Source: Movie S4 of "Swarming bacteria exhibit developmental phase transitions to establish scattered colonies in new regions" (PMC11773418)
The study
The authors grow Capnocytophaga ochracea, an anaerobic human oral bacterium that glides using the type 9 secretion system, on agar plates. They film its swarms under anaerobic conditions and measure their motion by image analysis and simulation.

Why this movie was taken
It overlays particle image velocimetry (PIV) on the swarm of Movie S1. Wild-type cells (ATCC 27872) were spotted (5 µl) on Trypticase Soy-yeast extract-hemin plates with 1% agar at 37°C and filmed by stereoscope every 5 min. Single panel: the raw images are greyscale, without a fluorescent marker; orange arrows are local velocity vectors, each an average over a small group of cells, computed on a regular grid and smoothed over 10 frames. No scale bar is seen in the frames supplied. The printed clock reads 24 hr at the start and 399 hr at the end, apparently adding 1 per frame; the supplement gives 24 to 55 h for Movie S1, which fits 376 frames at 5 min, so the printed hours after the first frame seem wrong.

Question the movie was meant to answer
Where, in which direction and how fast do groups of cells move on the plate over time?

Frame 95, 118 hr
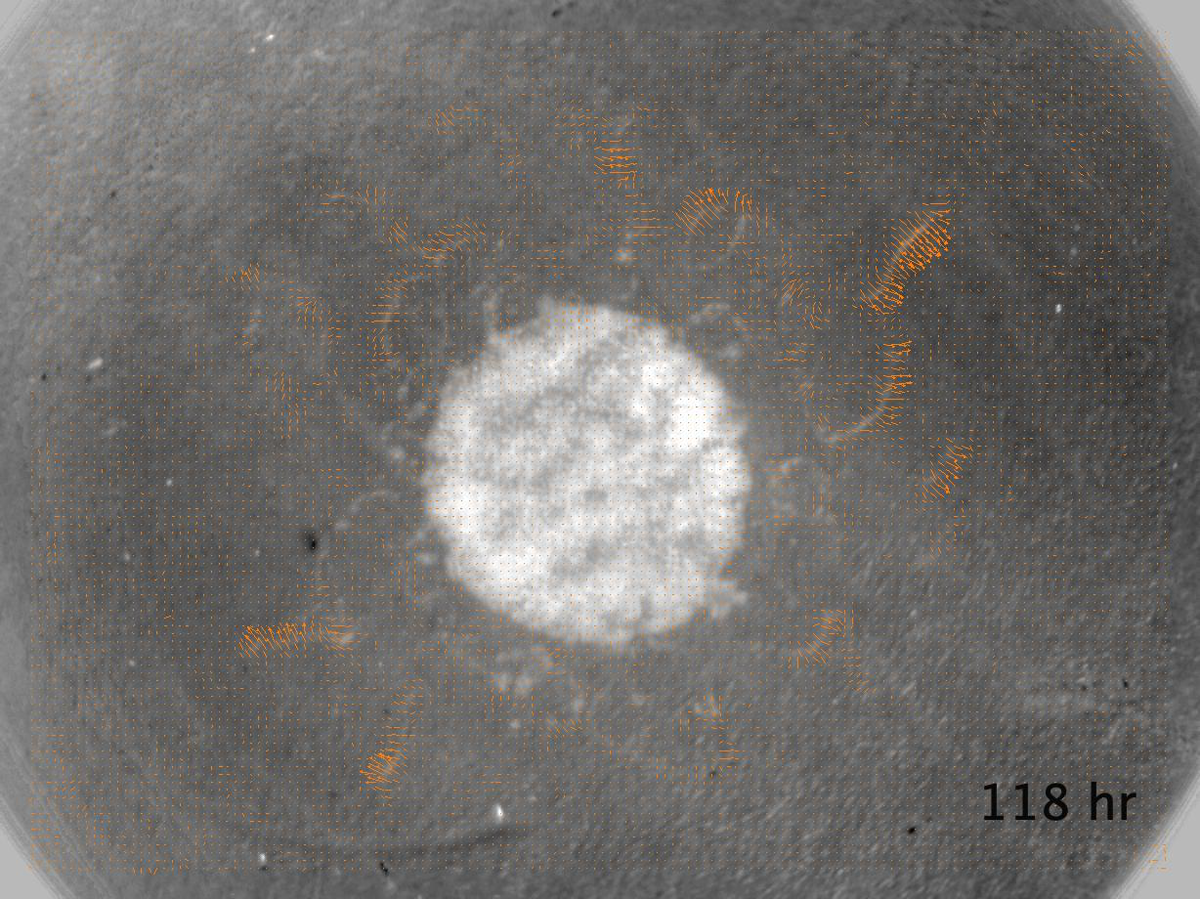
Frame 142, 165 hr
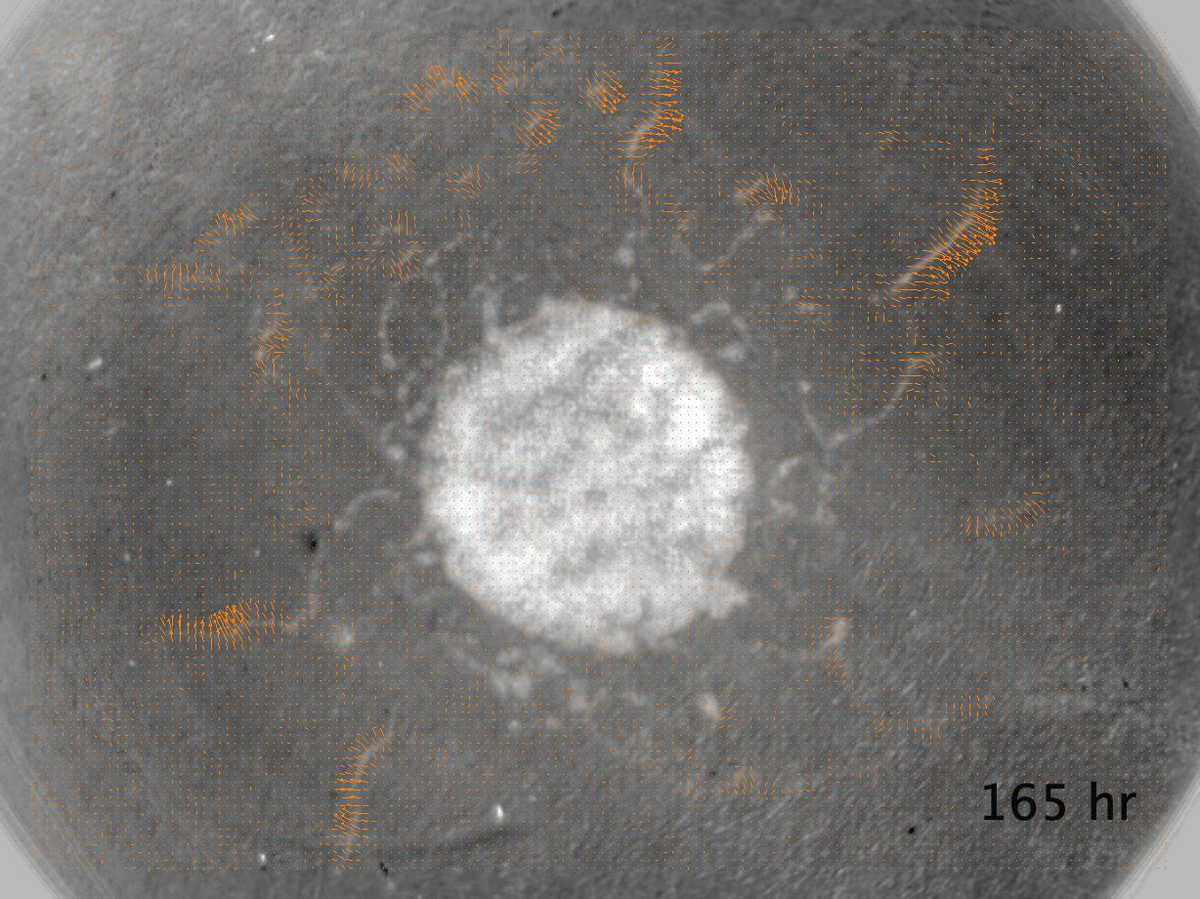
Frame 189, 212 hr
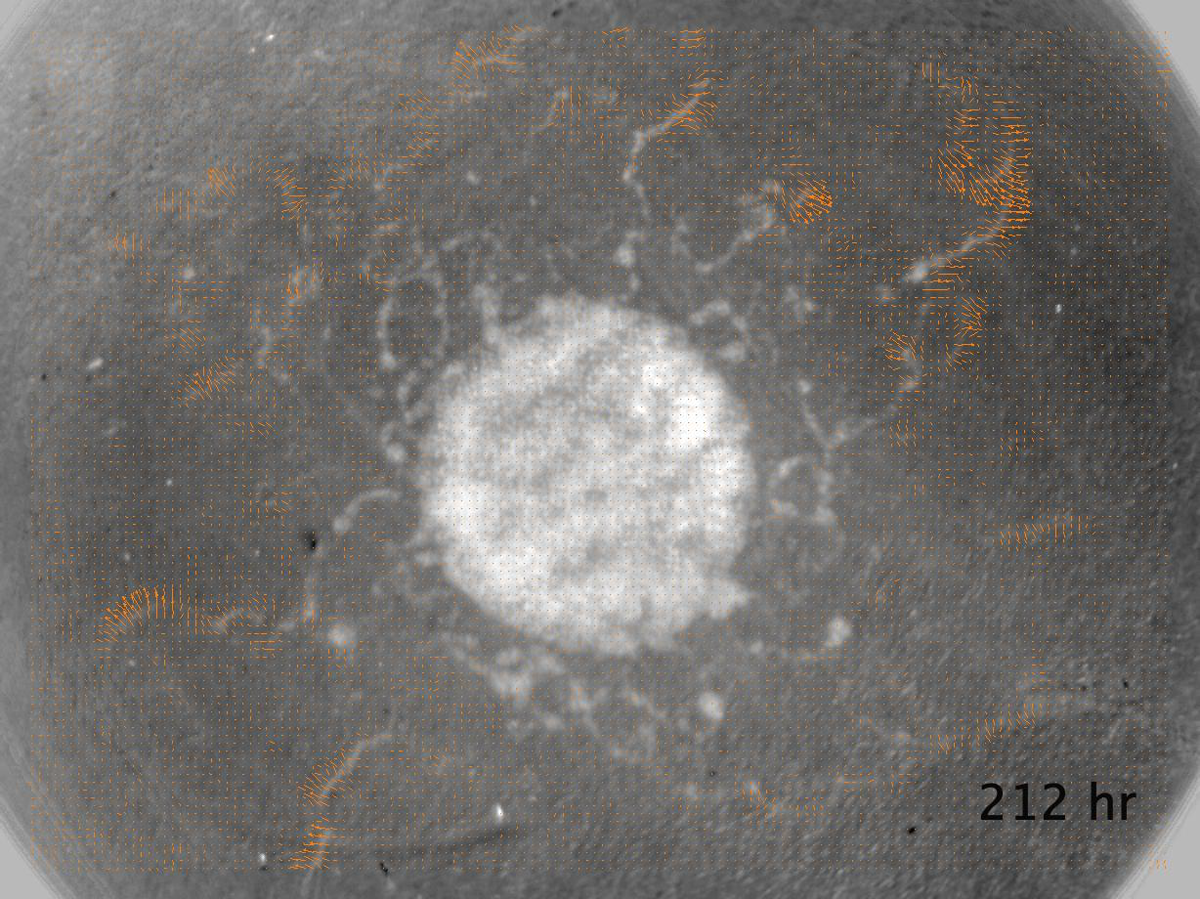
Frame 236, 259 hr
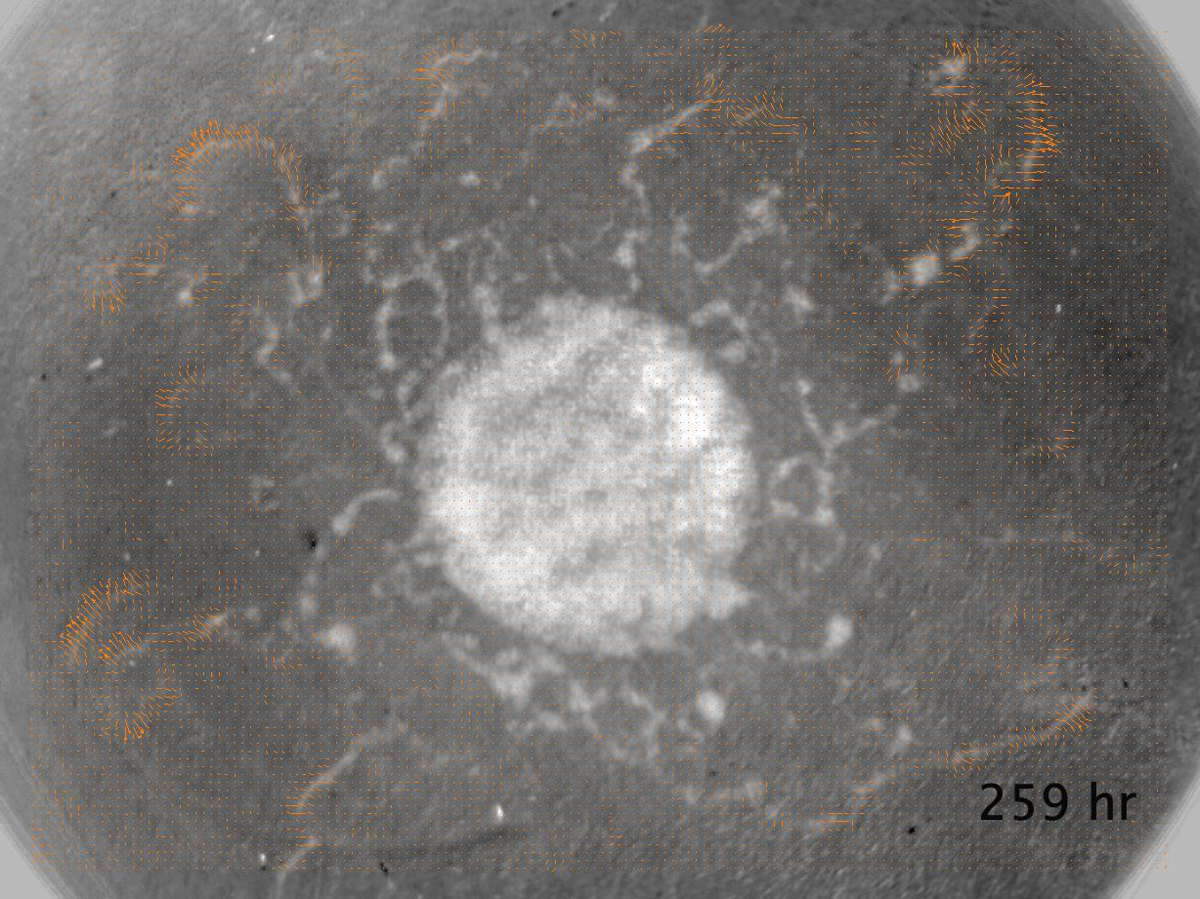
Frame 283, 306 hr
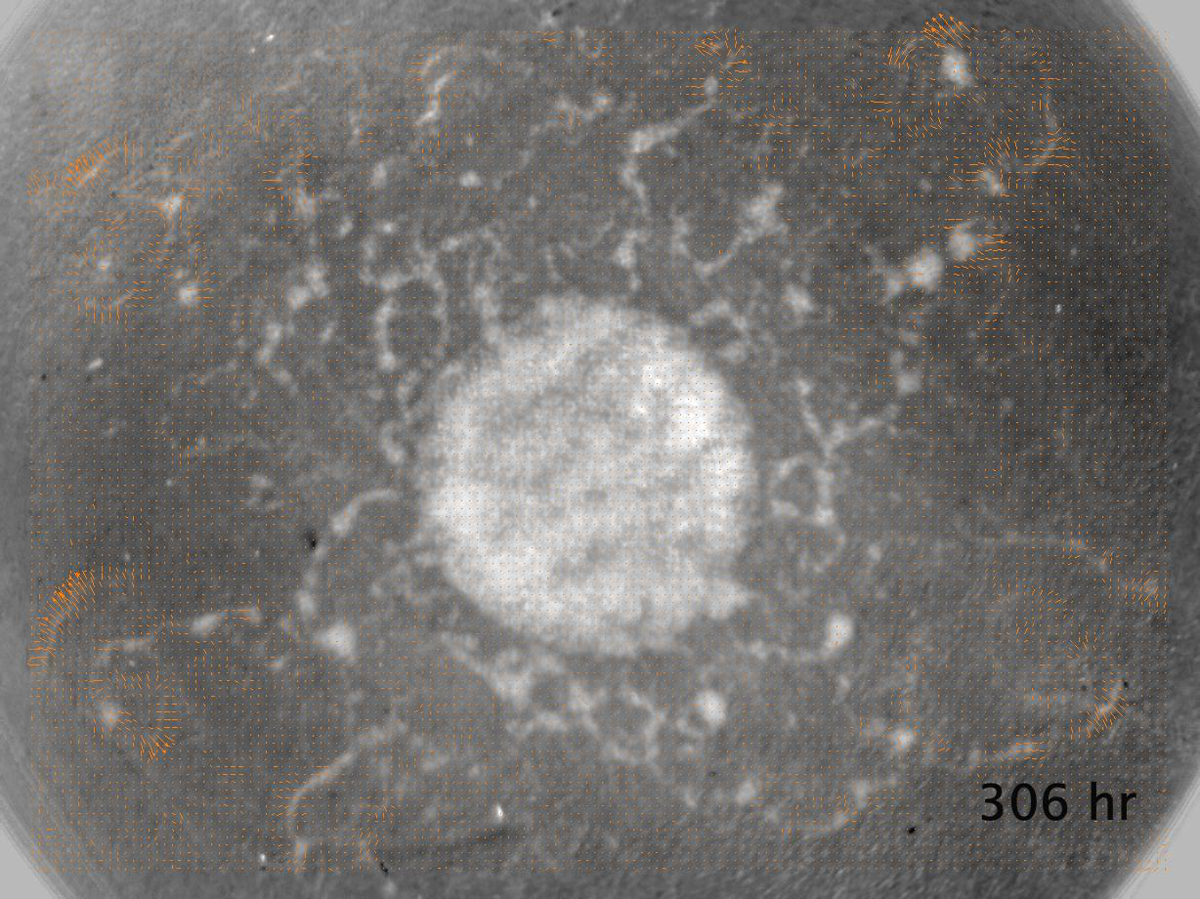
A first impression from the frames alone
Arms that arise independently on different flanks mostly sweep the same way round the colony. In the frames, the arm above the colony shifts rightward, the arm on the right flank shifts downward, the arm below shifts leftward and the left arm shifts and curls upward. All of these are clockwise as filmed, with an added outward component. The arms start at separate sites, so independent random turning should give mixed senses. Growth pressure has no handedness. In related gliders, surface adhesins follow a helical track and cells turn with a bias (established). A chiral cell-level bias amplified by contact is therefore a plausible inference. Some smaller groups break the pattern (around frames 183-225), so the bias is not absolute. Image orientation is unknown, and the sweep of a front need not match the path of its cells.

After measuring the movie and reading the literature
Long swarm arms often sweep clockwise around colony
In two of three filmed colonies of a gliding mouth bacterium, the long early arms growing out on different sides mostly swept sideways in the same clockwise sense as filmed, whereas the third colony showed no such bias and the cause is untested.

The first reader saw arms on separate flanks of one swarm sweeping the same way round. In this swarm that is there. Optic flow on the raw film, with correct signs on synthetic arms, no registered drift and an even background, gives 82-89% clockwise moving pixels in frames 60-180. The upper-right, top, left and lower-left arms are 97-100% clockwise, and the thin right-flank arm also sweeps clockwise; a further lower-right arm moves mainly outward. Twelve of fifteen sectors agree (p=0.0025). The bias is absent before frame 60 and beside the colony, and it fades after about frame 240. Three sizeable groups go the other way.

The replicates divide. In Movie S3, 16 of 18 sectors are clockwise early and 14 of 18 later. In Movie S2 there is none, or a slight opposite bias, 7 of 18. S2 looks dominated by arcs and rings, though its one big radial arm does sweep clockwise. Across films, long early radial segments go clockwise in 23 of 31 cases, most of them from S3. Drop the length cut and it is 35 of 57; count all groups and it is 150 of 286. So the claim covers long early arms in two of three plates and nothing wider. The cut was partly made after looking, and a kymograph test failed to show the bias in S1.

The paper reports counterclockwise local vorticity. By eye, the clearest arms bend left at the tip while bulging clockwise, which would reconcile the two. But only 18 of 31 long early segments curve left, and in S3 the convex side does not lead (18 of 34). This mechanism is a suggestion, not a result.

The paper measures local curl, not motion about the colony, and its ranking of replicates is nearly the reverse of mine. Its Fig. 3B appears to show the strongest arm moving clockwise without remark. I did not open Figs S5 and S6. A handed motor in a related glider is published, so chirality is expected in kind.

A chiral bias exposed by long fronts is the best single account, at about 40%. Chance with three plates, geometry, and a shared surface-fluid swirl remain possible. Whether clockwise is the true sense from above the agar is unknown. The deciding test, not possible here, is new plates filmed from both sides, with arms scored blind, tracked cells and non-gliding controls.

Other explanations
1. Chance in few arms and plates (about 30%). For: S1 rests on four or five arms, one plate of three is null, and the length cut was chosen partly after looking. Against: S3 repeats in many sectors (16/18).
2. Geometry plus early symmetry breaking (about 17%): an arc moves toward its convex side whatever its hand (37/55, 30/37 and 76/122 elongated groups), and neighbours could pass one sense round the colony. For: convex lead is seen overall. Against: it does not explain why S1 and S3 share a sense, and convex lead fails among S3's early radial segments.
3. Shared physical bias of the rig, such as a swirl in the surface fluid or drying (about 11%). For: not excluded by any test here; the box was fixed to a stereoscope. Against: plate drift and rotation excluded; a one-sided cause should give one direction, not a tangential one on all flanks; S2 is null (same described setup).
4. Measurement artefact (about 2%). Against: correct sign on synthetic arms, even background, arms visible by eye. For: the kymograph test disagreed in S1.

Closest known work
Nearest, opened: PMC11773418 (source). Same swarms and a local counterclockwise vorticity bias. What is left as new is only the colony-centred sense of the long early arms, clockwise as filmed, in two of its three films.
PMC12239597 (opened at keywords): F. johnsoniae T9SS motors turn mostly counterclockwise and a GldJ truncation reverses them; chiral motor, no handed colony arms in the passages read.
PMC8481357 (opened at turning keywords): collective microcolony motion in F. johnsoniae; no handed sweep in the passages matched.
PMC9870892 (abstract only): gliding cells roll counterclockwise about their axis seen from the rear.
PMC3248392 (abstract only): radial and spiral inward streams in Proteus colonies; a different organism and motility.

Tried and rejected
Measurements against the reading: angle-time kymographs gave no bias in S1 (5/13 sectors, p=0.73) or S2 (8/18, p=0.80), a bias only in S3 (16/22, p=0.01); they are affected by brightening deposits and stop near 430 px, so I weigh them less, but they do not support S1. All groups: 150/286 clockwise over three films; S2 alone 16/47 (p=0.04) and its compact groups 6/25 (p=0.015), i.e. counterclockwise. Early radial segments without length cut 35/57, later 18/40. By length, early segments below 28 px 5/14, 28-40 px 10/19; long but late 7/18. S1 near the colony 0.25 clockwise and frames 300-371 0.33. In S2 mostly-tangential pixels are 0.41 clockwise. Universal left curl of arms rejected: 18/31. The length and time cuts were partly chosen after seeing the data, with no correction for multiple tests.

